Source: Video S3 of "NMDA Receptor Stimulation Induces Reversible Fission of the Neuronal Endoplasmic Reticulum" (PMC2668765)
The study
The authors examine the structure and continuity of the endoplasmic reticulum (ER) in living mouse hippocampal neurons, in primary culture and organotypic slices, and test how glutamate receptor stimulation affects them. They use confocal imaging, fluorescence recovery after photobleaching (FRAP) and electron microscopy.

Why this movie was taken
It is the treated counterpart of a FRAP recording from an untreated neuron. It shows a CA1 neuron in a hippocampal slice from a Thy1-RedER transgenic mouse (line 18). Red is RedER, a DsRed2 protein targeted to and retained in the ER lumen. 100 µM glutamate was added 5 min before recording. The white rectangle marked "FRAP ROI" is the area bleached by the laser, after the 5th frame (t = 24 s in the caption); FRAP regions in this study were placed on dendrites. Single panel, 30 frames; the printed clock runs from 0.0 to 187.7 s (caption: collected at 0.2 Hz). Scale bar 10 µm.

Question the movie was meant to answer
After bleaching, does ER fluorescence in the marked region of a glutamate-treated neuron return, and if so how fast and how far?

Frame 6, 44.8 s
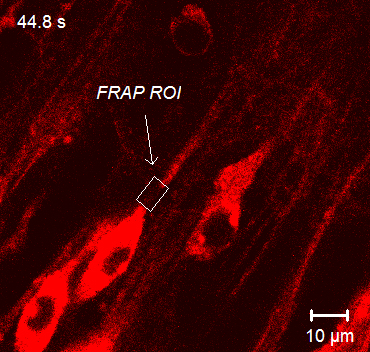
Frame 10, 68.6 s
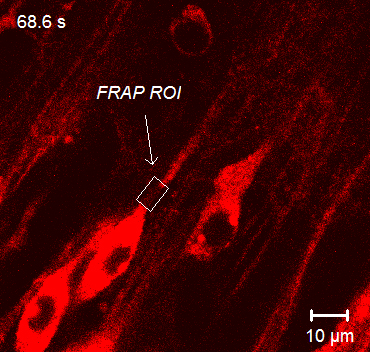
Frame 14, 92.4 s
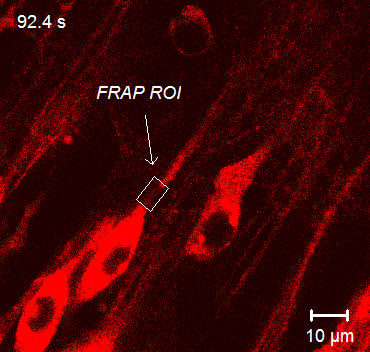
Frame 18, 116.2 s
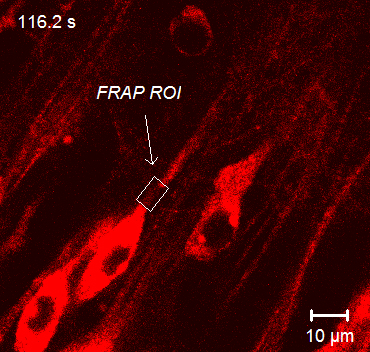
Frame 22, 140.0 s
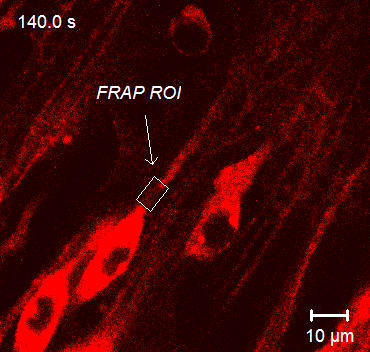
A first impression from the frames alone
Fluorescence returns throughout the stretch at once, which inflow along the lumen from its ends does not predict. Seen: the faint signal rises along the dendrite's path, the centre gaining about as much as the rest, while the borders stay abrupt and the tissue beside it stays almost flat. Known: diffusion from the ends brightens the borders first. Inference: the source may be local, either DsRed2 leaving a reversible dark state or less-bleached ER above and below the focal plane mixing across the dendrite's thickness. The second would mean short-range exchange across the dendrite survives while exchange along it is blocked. Mobile unbleached fragments too small to resolve are a third possibility.

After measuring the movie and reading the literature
Bleached dendrite brightens faintly along its whole length
In the one glutamate-treated neuron filmed, the small amount of ER fluorescence that came back after bleaching rose along the whole bleached stretch, but the movies cannot tell whether it leaked in through surviving connections or the dye itself partly recovered.

In the one treated neuron filmed (1 of 1), the bleached dendrite regains a little ER fluorescence along its whole length. Over 143 s the soma side gains about 30-32 grey levels, the centre 21-25 and the distal part 16-19, while tissue alongside changes by -2 to +4. The gain follows the dendrite's width, and neither registration nor background explains it. Scaled to the signal lost, it is 10-17% everywhere. All three thirds are rising by frames 9-11; the first three frames are too noisy to exclude a short lag away from the soma. So the observation stands, with a soma-side excess.

The interpretation does not follow. I asked whether diffusion from the ends could be rejected, and in this movie an ideal cable does fit worse than a rise with the same time course everywhere, by 19 chi-square units. But the control defeats the test: the untreated neuron, whose rapid recovery the paper takes as continuity, rejects the same cable by 42-110 units. Its centre also brightens as fast as its soma border for two frames. A near-simultaneous rise at 6 s sampling is thus not a mark of a local source. The treated movie's own result also weakens without border pixels, and it reversed under another baseline.

Two readings remain. Residual connected lumen, entered through few openings, fits as well as a local source and matches the paper's two-pool model. The borders regain a larger share of their loss than the interior (0.27-0.34 against 0.15), which favours traffic across them, but no refill was detected further out on the distal side. Alternatively, DsRed2 may return from a dark state. That would explain the even scaling and the similar slow creep in the most fragmented cultured neurons (Fig. S3B). Dark-state reversion is an established FRAP artefact, though no DsRed2 data were found at this time scale. Mixing through depth is untested and unlikely with the stated 10x objective.

The paper plots slow partial recovery as averages and, in what I read, does not ask where along the dendrite it occurs. What is new is therefore a description from one cell, in an 8-bit movie with saturated pre-bleach pixels and a bleach about four times longer than the control's. Bleaching a fixed slice, with z-stacks and raw data, would decide; none of these can be done here.

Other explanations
(1) Reversible dark state of DsRed2, about 30%. FOR: nearly even gain/loss inside the zone; neurons #15-18 in Fig. S3B all creep from about 0.08 to 0.22, read by eye. AGAINST: higher regained share at the borders, unless lighter bleaching is more reversible; the GFP photoswitching in a check acts over seconds, here about 100 s; no DsRed2 measurement found. The decisive test, bleaching a fixed slice, cannot be run here.
(2) Ideal diffusion of one population from the ends, about 10%. AGAINST: delta chi2 19.1 in the full window. FOR/undecided: only 8.7 and 2.7 when border pixels are dropped; preferred (613 v 643) with a linear static offset; and the same model is also rejected in the untreated cell.
(3) Mixing from above or below focus, about 7%. No z-stacks exist, so untested. AGAINST: Methods give a 10x objective for slice FRAP, which should bleach nearly through the dendrite (inference).
(4) Drift, gain change or moving fragments, about 3%. AGAINST: flat surroundings; the paper reports largely stationary vesicles.

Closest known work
PMC2668765 (source, opened) is nearest: same slow partial recovery, ROI average only, two exchanging pools.
PMC4169462 (opened in part): dark-state reversion mimics mobility in FRAP, worst for slow proteins; names GFP, CFP and YFP, not DsRed2.
PMC13317608 (opened in passages): about 75-fold lower lumenal mobility in fragmented ER of human iNeurons; different perturbation, spatial profile not seen in those passages.
PMC3393724 (search snippet only): spatially resolved FRAP in cilia.
PMC3318116: not available.
Left as new: only the position-resolved description of the residual recovery in one cell.

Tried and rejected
Drift or gain as the source. Model choice as proof of a local source: rejected because the untreated movie gives the same verdict more strongly; earlier simulations showed only that the two ideal models differ, not that real transport follows the cable. End diffusion plus a local term fitted better than either alone.
Correction to the first draft: I had said the distal dendrite's fading disappears with an independent mask. Re-measured, fading persists at 64-80 px (108.0 to 104.3, 109.3 to 101.6, 95.2 to 86.6) while similar structures elsewhere rise (102.3 to 105.5), but it is absent at 88-96 px; cause unknown. The hand-derived border recovery of 0.4-0.7 is replaced by the a check values.

